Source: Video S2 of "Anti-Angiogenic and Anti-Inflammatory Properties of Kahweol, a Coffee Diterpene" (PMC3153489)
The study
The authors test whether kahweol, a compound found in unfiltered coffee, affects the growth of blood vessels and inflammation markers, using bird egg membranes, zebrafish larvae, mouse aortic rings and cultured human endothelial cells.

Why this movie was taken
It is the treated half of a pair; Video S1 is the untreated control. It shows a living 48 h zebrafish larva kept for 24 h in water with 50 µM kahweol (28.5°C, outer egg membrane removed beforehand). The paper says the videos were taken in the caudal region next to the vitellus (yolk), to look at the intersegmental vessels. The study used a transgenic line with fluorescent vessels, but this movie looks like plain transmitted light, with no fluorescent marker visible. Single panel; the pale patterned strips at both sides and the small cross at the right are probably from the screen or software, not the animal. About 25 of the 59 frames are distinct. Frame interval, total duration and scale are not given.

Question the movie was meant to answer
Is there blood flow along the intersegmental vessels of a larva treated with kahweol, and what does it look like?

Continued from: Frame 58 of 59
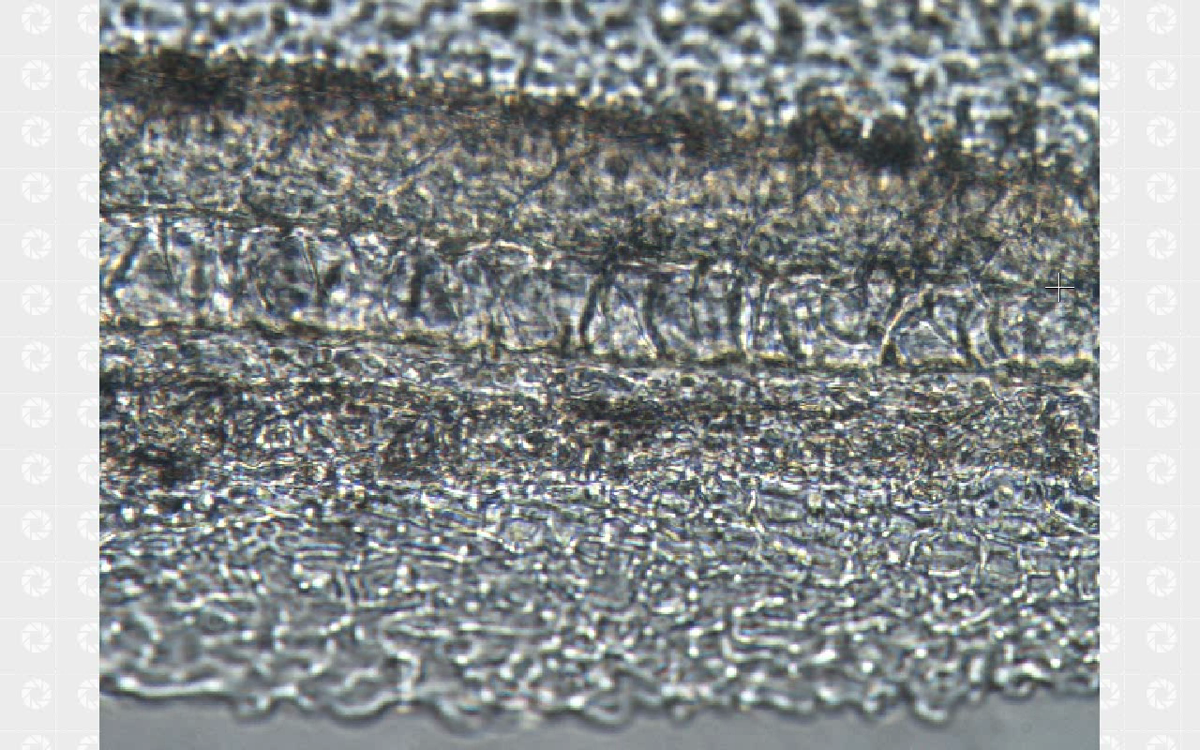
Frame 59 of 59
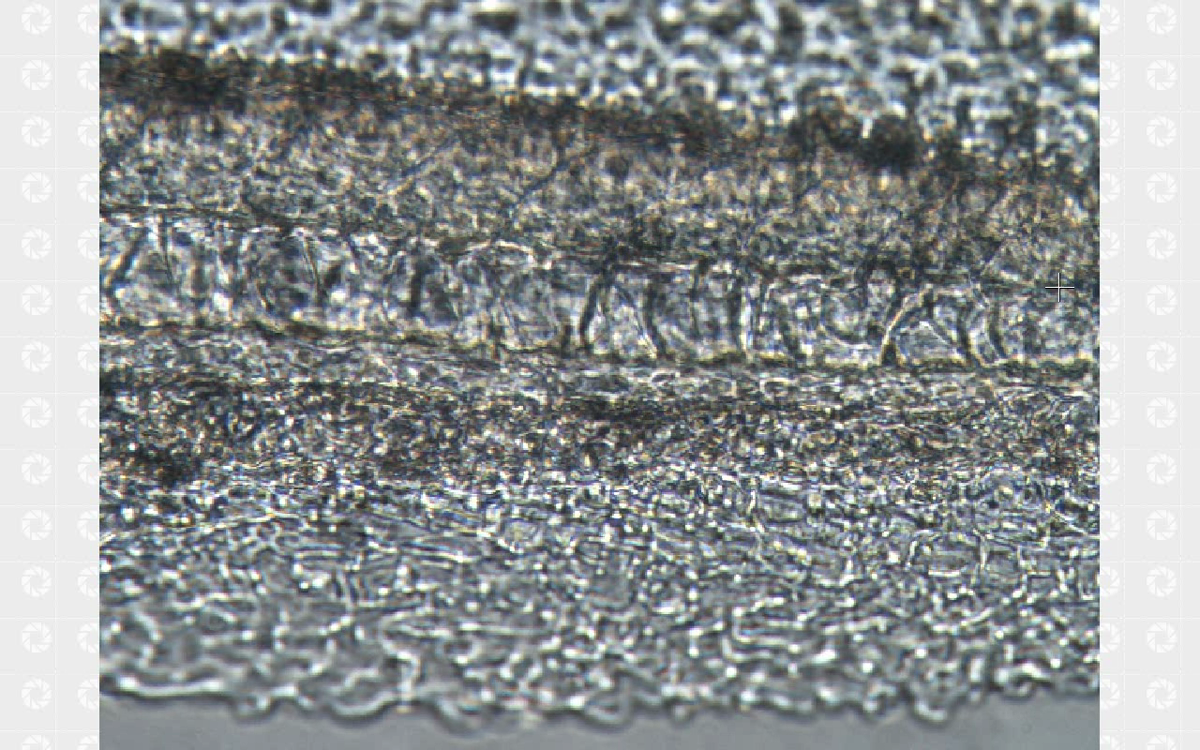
Blood cells in the presumed dorsal aorta are replaced once more, and they probably remain in a slow phase along at least part of the vessel. In one step, the small outlines and nested arcs under the notochord give way to a few larger, bright-rimmed ovals, spaced apart and mostly lying lengthwise. Such clear rims fit cells moving little during the exposure, perhaps flattened cells aligned with the flow, while the layer farther along looks smoother and more drawn out. None can be matched to an earlier outline, so direction stays unread.

The deeper band, probably the vein, exchanges fine arcs for scattered bright grains, so its contents are still turning over. The notochord walls, fin fold and oblique somite lines hold still.

The movie therefore ends with active, probably pulsatile trunk circulation and no blood cell seen in an intersegmental path. Failure of the heart is an unlikely reason, but unopened vessels, plasma-only flow and out-of-focus vessels cannot be separated here, and linking this to kahweol needs the control.

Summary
In zebrafish generally, the heart pumps blood tailward through the dorsal aorta under the notochord and back through the caudal vein, while intersegmental vessels branch between somites. In this kahweol-treated larva, the contents of the presumed aorta and vein are replaced in every distinct image from frame 3 to frame 59, while the notochord, somites and fin fold hold still. Small bodies also pass along narrow loops at the base of the ventral fin fold, probably perfused branches of the caudal vein plexus. Circulating blood cells explain this better than body movement.

The presumed aorta alternates between resolvable, cell-sized outlines (clearest around frames 1, 39, 49 and 58) and lengthwise streaks or haze (around frames 3, 28, 33, 47 and 52). Two halves of its visible length change together while the fin fold keeps its sharpness, so these are probably slower and faster phases driven by a beating heart. The vein tends to sharpen and soften with the aorta, but weakly and by less. No real times, beat rate or flow direction can be given, because the frame interval is unknown and no cell could be followed.

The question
No blood-cell flow is detectable along any intersegmental vessel here, so there is none to describe. In the untreated control (Video S1), the same comparison of images over time reveals moving blood cells in about seven intersegmental vessels and in dorsal vessels linking them, across still tissue and despite heavy pigment. In the treated larva, the somites and notochord show only isolated flickering specks and no continuous path, while the aorta, vein and ventral loops are active. Heart failure is therefore an unlikely explanation, and the method would probably have found blood-cell flow like the control's. Absent, closed or very narrow vessels, plasma-only flow and vessels out of focus remain possible. The contrast fits an effect of kahweol on intersegmental perfusion, but one larva per group cannot establish it.

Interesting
1. Intersegmental vessels may be too narrow for red cells rather than missing. In another zebrafish model with narrowed vessels, intersegmental red-cell flow fell with lumen diameter, and two embryos had none (PMC10721208). Confidence is low, because endothelium is invisible here. An endothelial reporter with red-cell labelling and injected dextran would separate absent, closed and plasma-only vessels.

2. The treated larva has at least three open meshes along its ventral venous loops, larger than those visible in the control. Normally these loops are pruned into a single caudal vein by about 60 h (PMC8318303). Kahweol might delay that pruning, or blood denied to the intersegmental vessels might keep the loops open. Confidence is low: the two movies may show different tail levels. Stage- and position-matched endothelial imaging from 48 to 72 h would test it.

3. Detail in the vein follows that in the aorta weakly and with smaller swings, in the control as well as here. The heart's pulse may be damped before venous return, independently of kahweol. Confidence is moderate for the association and low for the cause, given 23 distinct images. High-speed imaging of labelled red cells with a simultaneous heart recording would test it.

